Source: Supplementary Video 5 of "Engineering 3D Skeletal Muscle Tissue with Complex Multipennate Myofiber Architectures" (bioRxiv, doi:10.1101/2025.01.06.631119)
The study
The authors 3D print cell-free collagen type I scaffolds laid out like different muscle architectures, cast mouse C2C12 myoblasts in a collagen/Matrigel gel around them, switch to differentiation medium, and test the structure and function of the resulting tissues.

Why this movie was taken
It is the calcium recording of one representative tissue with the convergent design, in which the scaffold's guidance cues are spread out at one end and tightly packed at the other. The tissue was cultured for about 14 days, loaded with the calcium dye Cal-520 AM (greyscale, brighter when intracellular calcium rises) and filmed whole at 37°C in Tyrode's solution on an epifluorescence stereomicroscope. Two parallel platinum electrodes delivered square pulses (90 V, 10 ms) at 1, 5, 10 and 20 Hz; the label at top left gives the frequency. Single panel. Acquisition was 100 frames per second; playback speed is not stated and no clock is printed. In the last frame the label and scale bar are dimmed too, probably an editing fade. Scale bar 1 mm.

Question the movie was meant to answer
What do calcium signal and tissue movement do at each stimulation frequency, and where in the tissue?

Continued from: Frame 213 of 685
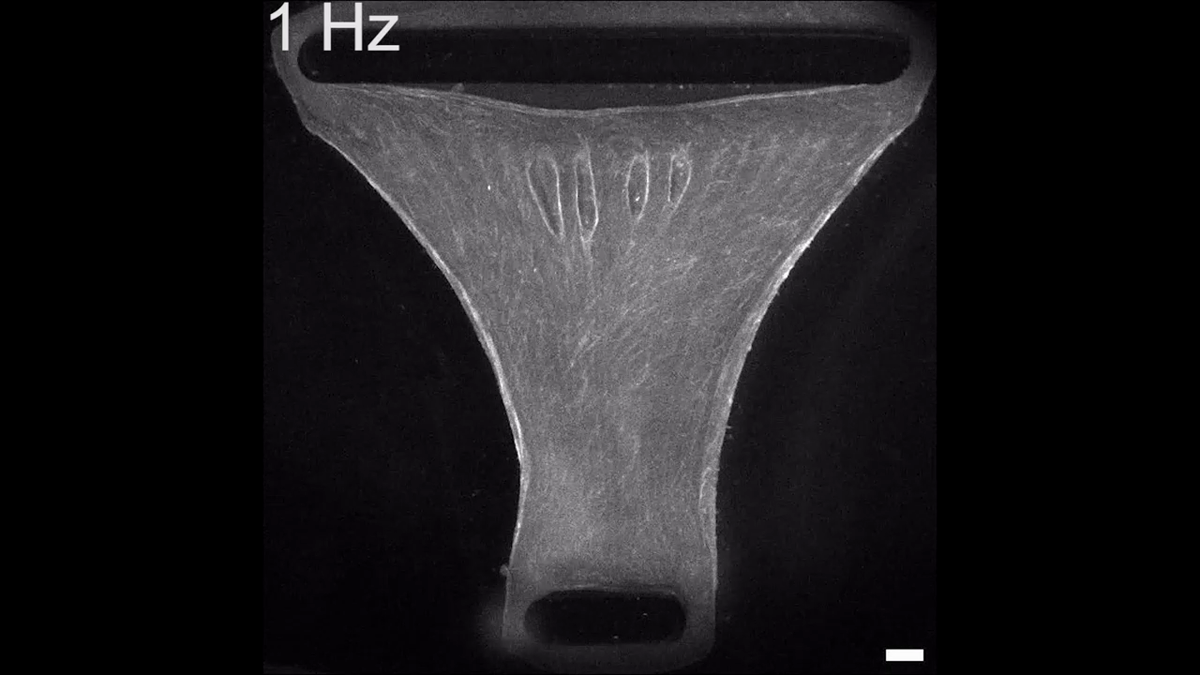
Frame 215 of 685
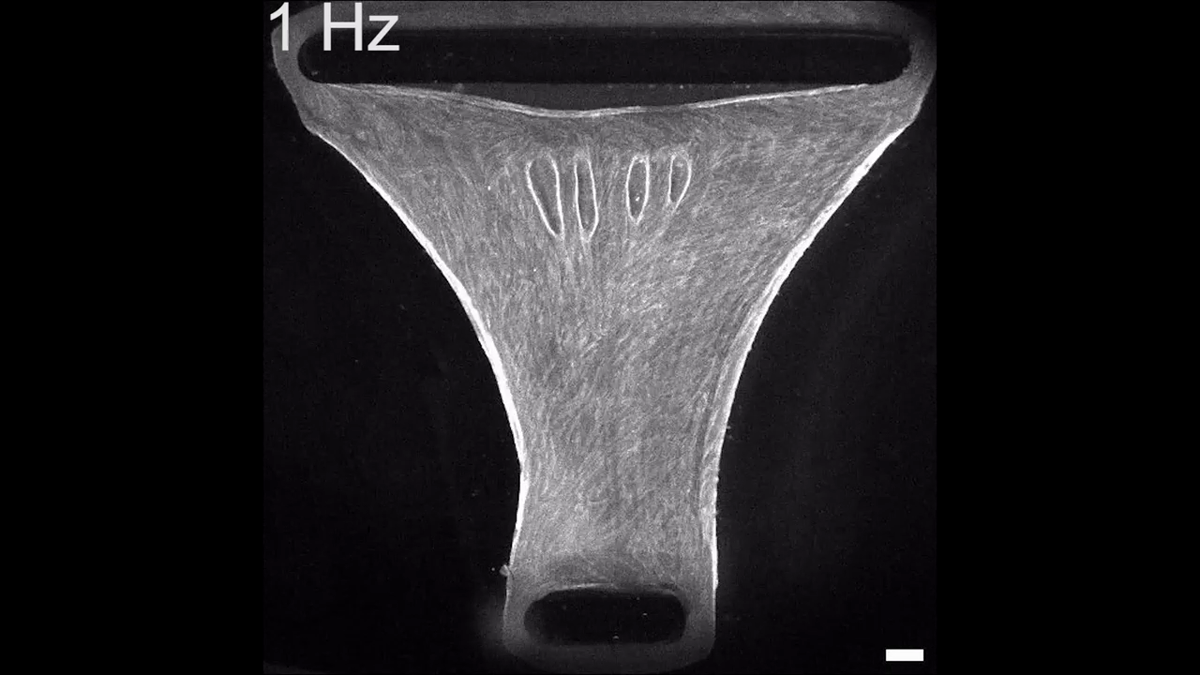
A fifth pulse has almost certainly fired the whole myotube population, 30 frames after the fourth, so the tissue still answers 1 Hz one-for-one. Cal-520 rises again from wide end to narrow end with no visible front or clear loss of strength, and the few oblique myotubes active just before merge into the general response.

Myotubes fanning along the long axis, slanting across it and curling in the narrow half all seem to take part. Excitable cells are generally easier to depolarise along their length than across it, so the field is probably strong enough to override orientation. Poor alignment should therefore cost this muscle directed force more than calcium release.

The edges and gap rims rise most in absolute terms, but they were also brightest at rest, so calcium release per cell need not be greater there. The wide end's inner edge shifts barely inward and the sides hold, leaving any early shortening slight.

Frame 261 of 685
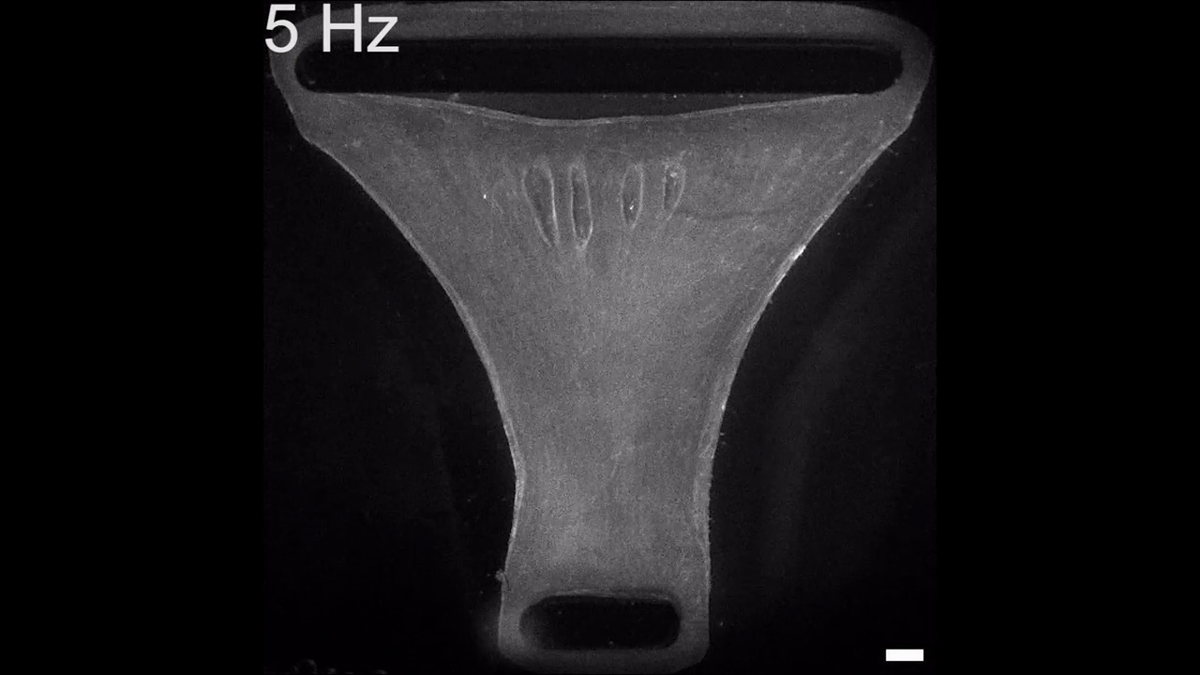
The myotubes finish clearing the fifth 1 Hz transient and return to scattered oblique firing. The 5 Hz clip then opens on a muscle that is again near rest, not one already summating calcium. Cal-520 stays low across roughly 15 frames. If the timing estimate holds, that is about half a second, in which 5 Hz pulses should have produced two or three tissue-wide rises, so stimulation has probably not started yet. The fade between clips rules out reading the dimmest moments as falling calcium.

Spontaneous activity is sparse: a few oblique myotubes near the midline light up and fade, leaving a smooth interior. By now a short segment of the free edge beside the obliquely aligned flank is bright, again suggesting local firing among border cells.

The whole tissue sits slightly displaced, probably from drift or repositioning between recordings rather than a twitch. A thin, dark, wavy line now runs from the gaps toward that flank. It may be a shallow crease or a fibre lying on the tissue, and it does not move with any calcium rise so far.

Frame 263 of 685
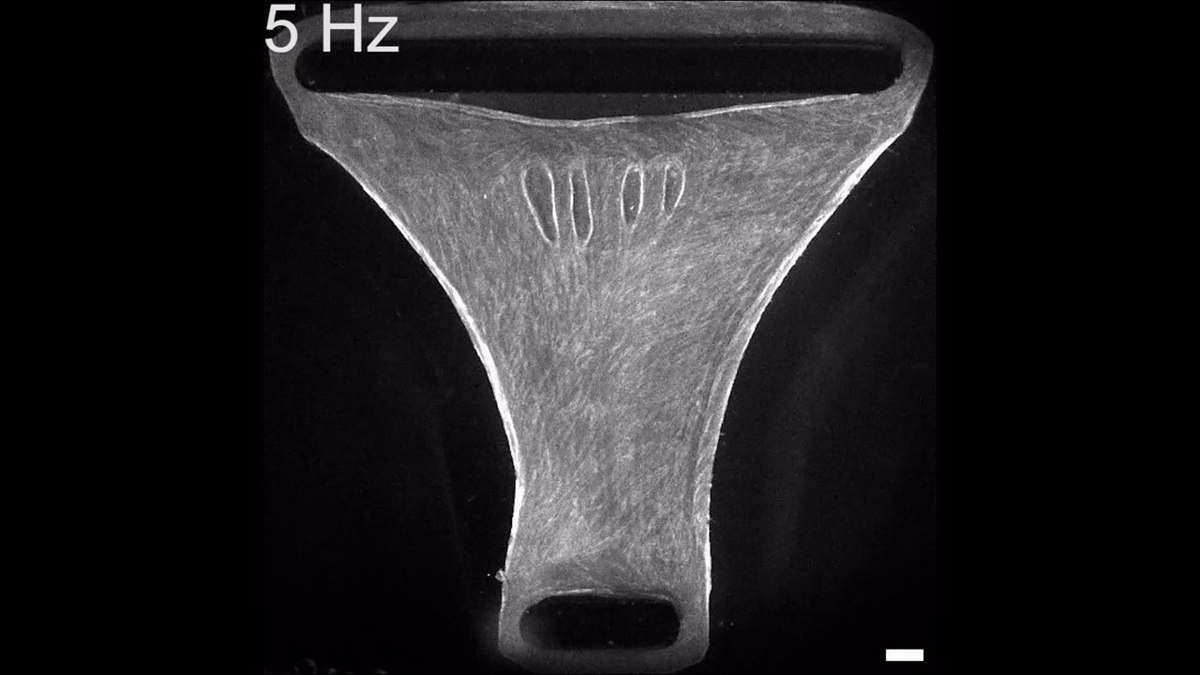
The first pulse of the 5 Hz train has very probably fired the whole myotube population, ending the quiet lead-in. Cal-520 goes from near rest to high throughout the tissue within two frames, with no visible front. This again favours direct field depolarisation and RyR1 release, and supports the earlier inference that stimulation had not yet begun. Starting from rest, this transient looks much like those at 1 Hz, so it says nothing about summation yet.

That test comes with the next pulse, due about six frames later if the timing estimate holds. At 1 Hz, the myotubes had cleared much but not all of their calcium by five frames, so SERCA may leave a residue to build on.

Next to the narrow anchor, active myotubes slant across the axis and border a dimmer arc, probably sparser or less mature tissue. The sides hold still, so calcium release has not yet produced visible shortening. The dark wavy line is now lost among active myotubes and remains unexplained.

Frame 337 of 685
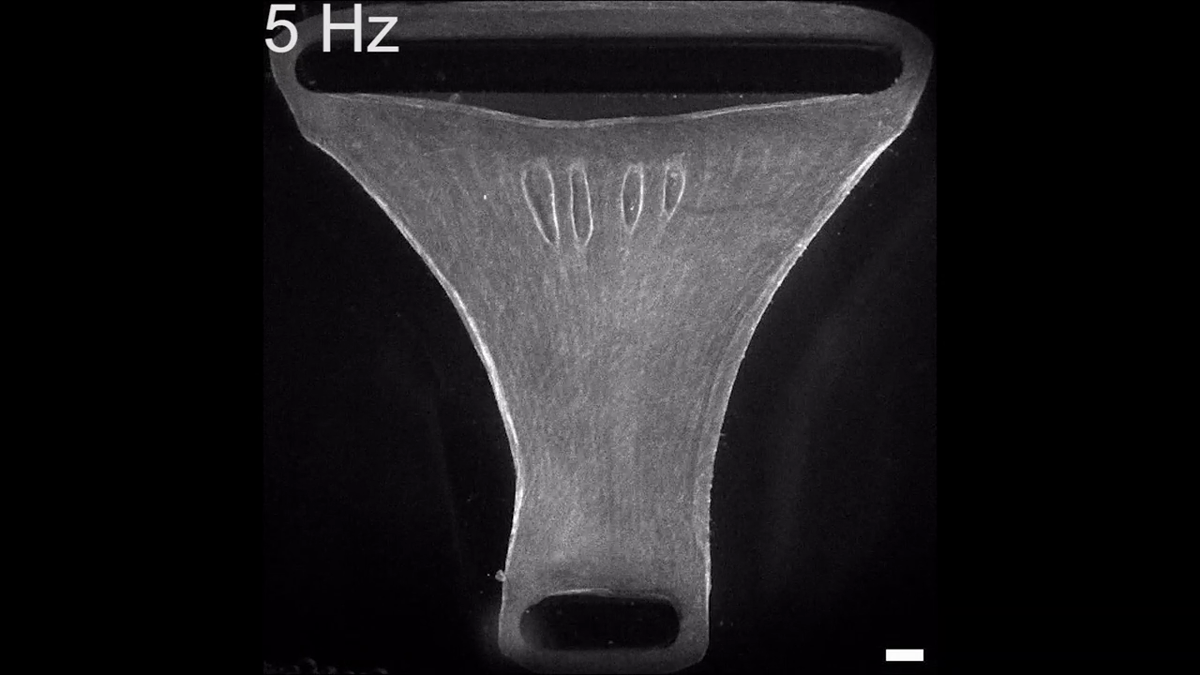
The myotubes follow 5 Hz pulses one by one, but no longer relax fully between them. Cal-520 rises throughout the tissue about every six frames (0.2 s if the timing holds) and is still doing so now; the present dimmer moment is a trough within the train. Away from the bright edges, the troughs sampled after the first few pulses keep roughly 40 to 50 percent of the rise above the rest at the start of this clip. SERCA therefore has time to remove only part of each release before RyR1 opens again. The true troughs may be a little deeper, since they can fall between sampled frames.

Peaks grow by roughly a tenth to a fifth over the first pulses and then level off, so summation is modest: most of the build-up is a raised floor under repeated transients, an unfused calcium signal. No fatigue is evident, and the troughs deepen slightly rather than creep upward.

Movement fuses more completely than calcium. The gaps shift about 20 µm toward the narrow end, the narrow anchor's inner edge shifts a similar distance the other way, and the border of the oblique flank moves outward by about 40 µm. These positions largely hold through the troughs, as expected if cross-bridges relax more slowly than calcium falls. The dark wavy line reappears in place at the troughs, which fits a static surface feature.

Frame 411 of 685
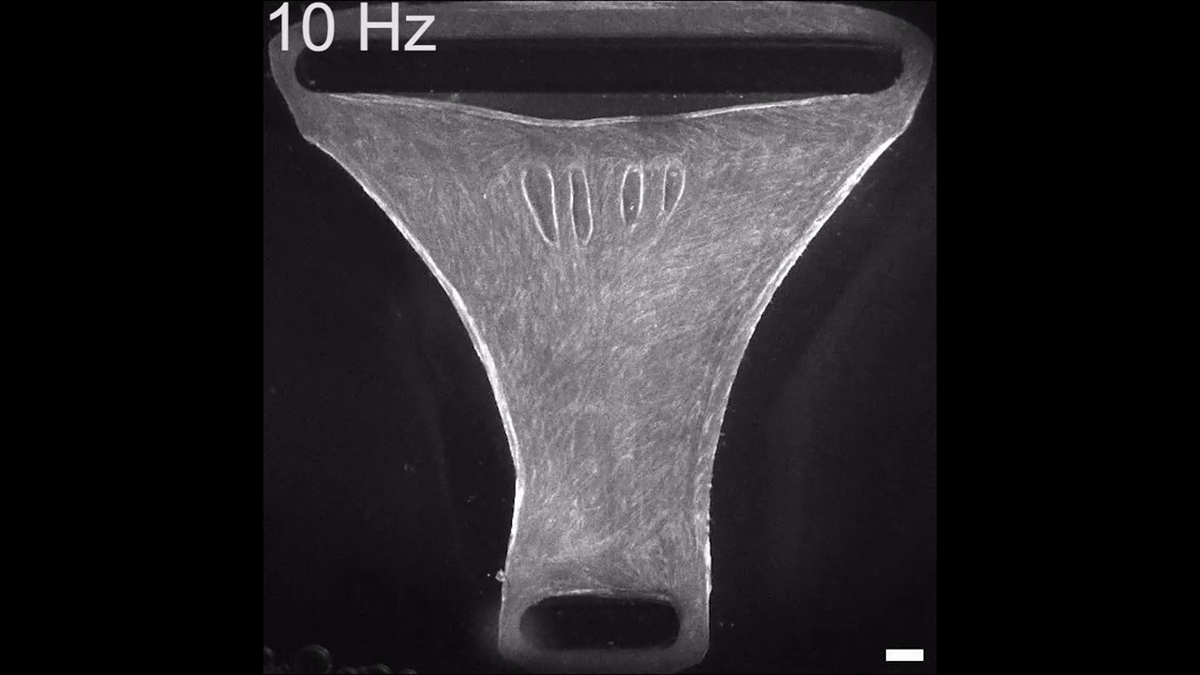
The myotubes keep answering separate 5 Hz pulses until that clip fades, then rest again before the 10 Hz train begins. Tissue-wide rises continue about every six frames at nearly constant height, with calcium only partly cleared in between, so neither RyR1 release nor store refilling visibly fails over about 3.5 s. The slight movement at both ends and the oblique flank stays held while calcium cycles.

At the start of 10 Hz, the myotubes look smooth and the edges dim, with only a few oblique cells active. Between one sampled moment and the next (about 0.07 s if the timing holds), Cal-520 becomes high from end to end, so the field has very probably recruited the population again. This first rise is smaller than the 5 Hz peaks above their own rest, but the bath also looks brighter here than before, so levels cannot be compared across clips. Pulses every three frames should outpace SERCA, but summation is not yet shown.

The outline has barely begun to move. The dark line now lies lower, near the opposite flank, suggesting a loose fibre rather than a fixed tissue crease.

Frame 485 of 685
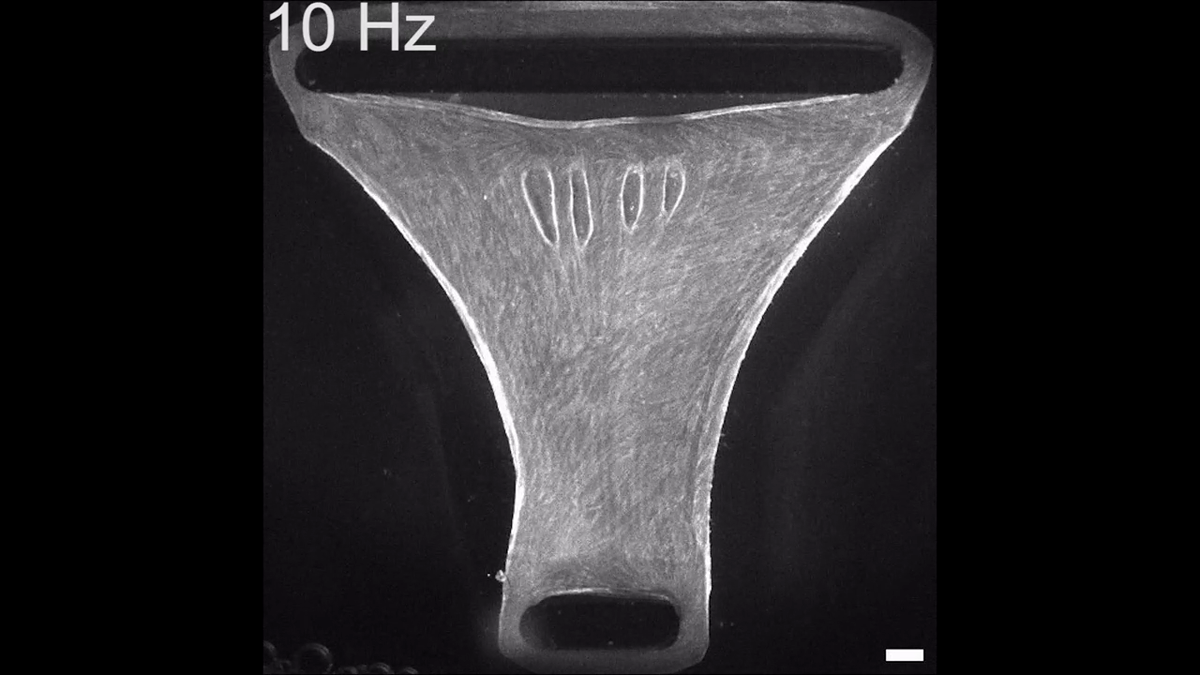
The myotubes now fuse most of their calcium under 10 Hz stimulation, because each pulse probably reopens RyR1 before SERCA has cleared the previous release. Cal-520 climbs over about six more frames, two pulses' worth, to roughly 25 to 55 percent above the first sampled rise in regions away from the bright edges. It then stays far above rest for about 70 frames (over 2 s if the timing holds). This stepwise climb shows the summation left open earlier, unless the first sample caught a rise still in progress.

Fusion is not perfect. A small tissue-wide ripple persists on the plateau, much shallower than the 5 Hz cycles, although the sampling cannot match each ripple to a pulse. The plateau also eases down, losing roughly a tenth to a fifth of its rise by now. Slightly less release per pulse would explain this, with dye bleaching as an alternative.

The tissue keeps shortening slightly after calcium is already high. Over about 20 to 30 frames the gaps move about 20 µm toward the narrow end, the narrow anchor's inner edge moves up to about 30 µm toward the wide end and the border of the oblique flank moves outward by about 40 µm, and all stay there. The delay behind calcium favours a real, sustained contraction, mostly held against the anchors.

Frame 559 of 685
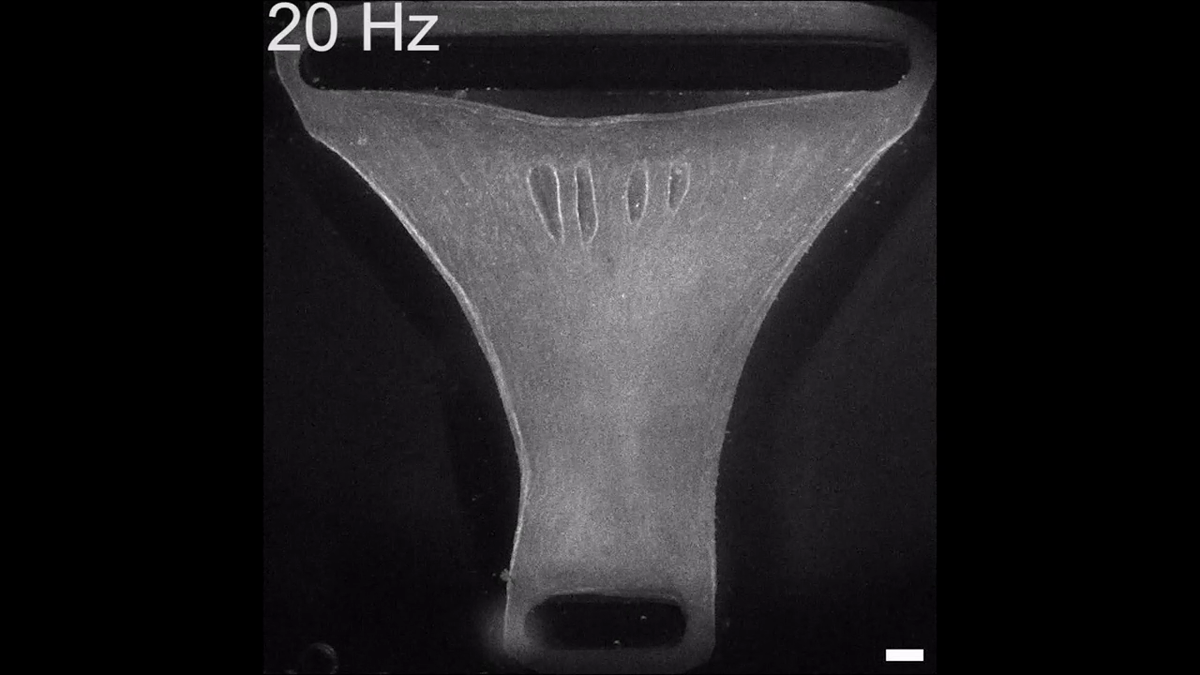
The myotubes keep calcium well above rest until the 10 Hz picture fades, but their plateau is slipping. Just before the fade, the central and narrow regions have lost roughly a fifth to a quarter of their early-plateau rise, and the ripple has nearly doubled, so successive releases fuse less completely. Less RyR1 release per pulse, from incomplete membrane recovery or partly depleted stores, is a likely cause; bleaching could lower the mean but would not deepen the ripple.

One corner of the wide end dims much more. The anchor's outer rim, beyond the slot, dims with it to below its resting level while the slot and nearby bath brighten, so this is probably haze drifting over the tissue, perhaps gas from the electrodes, and not a local loss of calcium. Relaxation happens off camera.

At 20 Hz, the myotubes first rest: the interior is smooth and the edges dim across 12 frames that should contain several pulses, so stimulation has probably not started. The muscle has recovered from its sustained load, and spontaneous firing is almost absent, perhaps because membranes or stores are less excitable after heavy use. The wide end's inner edge and gap tips sit slightly farther from the narrow anchor, which fits release of the 10 Hz contraction, although the anchor region has shifted too, so repositioning is equally plausible.

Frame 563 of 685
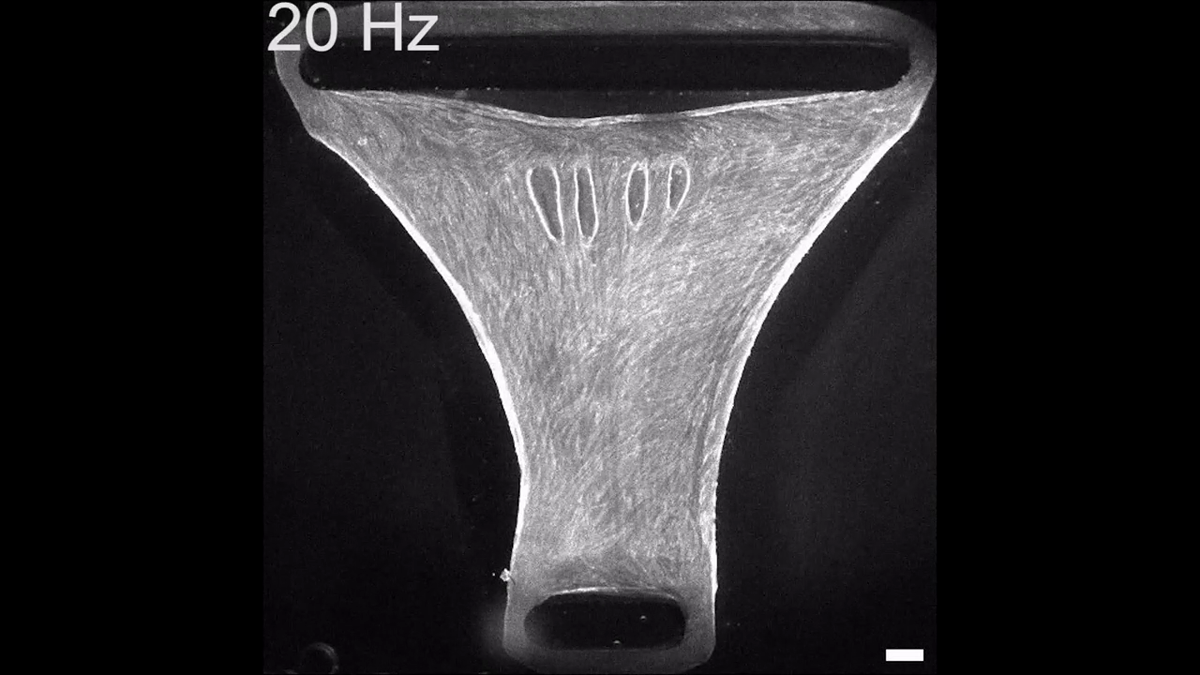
The 20 Hz train has very probably begun, recruiting myotubes throughout the tissue straight from rest. Cal-520 is still low one frame into the interval, then high from end to end three frames later (about 0.1 s if the timing holds). About two pulses fit in that gap, so this rise may already combine releases, but a single first transient would look similar, and summation at 20 Hz remains untested.

The full response weakens the earlier idea that heavy 10 Hz use had left membranes or stores less excitable: RyR1 still releases strongly, so the quiet before it was not exhaustion.

Active myotubes between the gaps and the wide end's inner edge run partly along that edge, and some curl near its corner. Border tension there probably competes with the converging scaffold cues. The inner edge at the narrow anchor seems to shift slightly toward the wide end while the sides hold, possibly early shortening, although its brightening could exaggerate this.

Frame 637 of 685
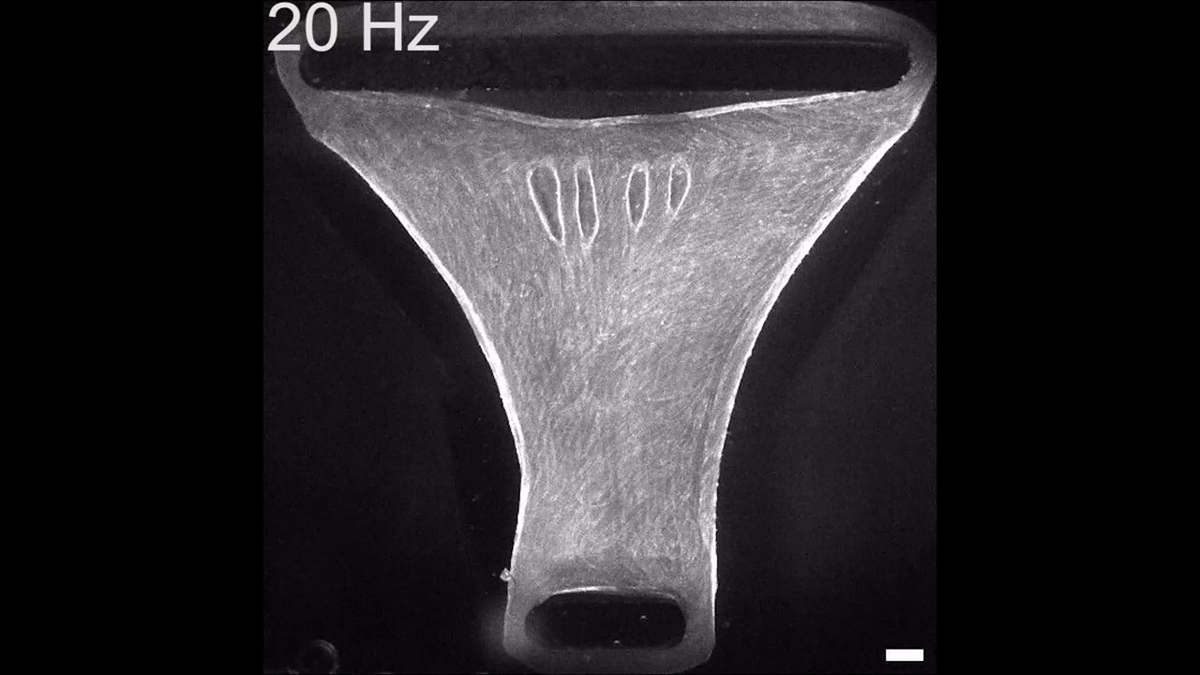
At 20 Hz, the myotubes hold smoothly fused calcium that peaks early and then sags steadily. Cal-520 climbs a little further for about six frames after the first high moment, then declines from there without a flat plateau. It shows no clear ripple and never nears rest, so each pulse probably reopens RyR1 well before SERCA can clear the last release. By now roughly a third of the rise is gone, by similar fractions along the midline, in the narrow half and on the inner parts of both flanks. A shared cause fits best: membranes failing to follow every pulse, inactivating RyR1 or falling stores, with bleaching possibly adding to it.

One wide-end corner darkens much more in the last dozen frames or so. Its shading also covers the anchor's outer rim beyond the slot and drops it below its resting level, while the slot brightens, as happened late at 10 Hz. Haze over the tissue, perhaps electrode gas, therefore probably veils the corner, whose calcium cannot be judged.

The tissue shortens slowly while calcium is already falling. Over about 25 frames the gaps move about 20 µm toward the narrow end, the narrow anchor's inner edge shifts slightly the other way and the border of the oblique flank moves outward, and then all hold. Force lagging calcium and staying near its ceiling would explain this, and it confirms the small sustained contraction seen at 10 Hz.

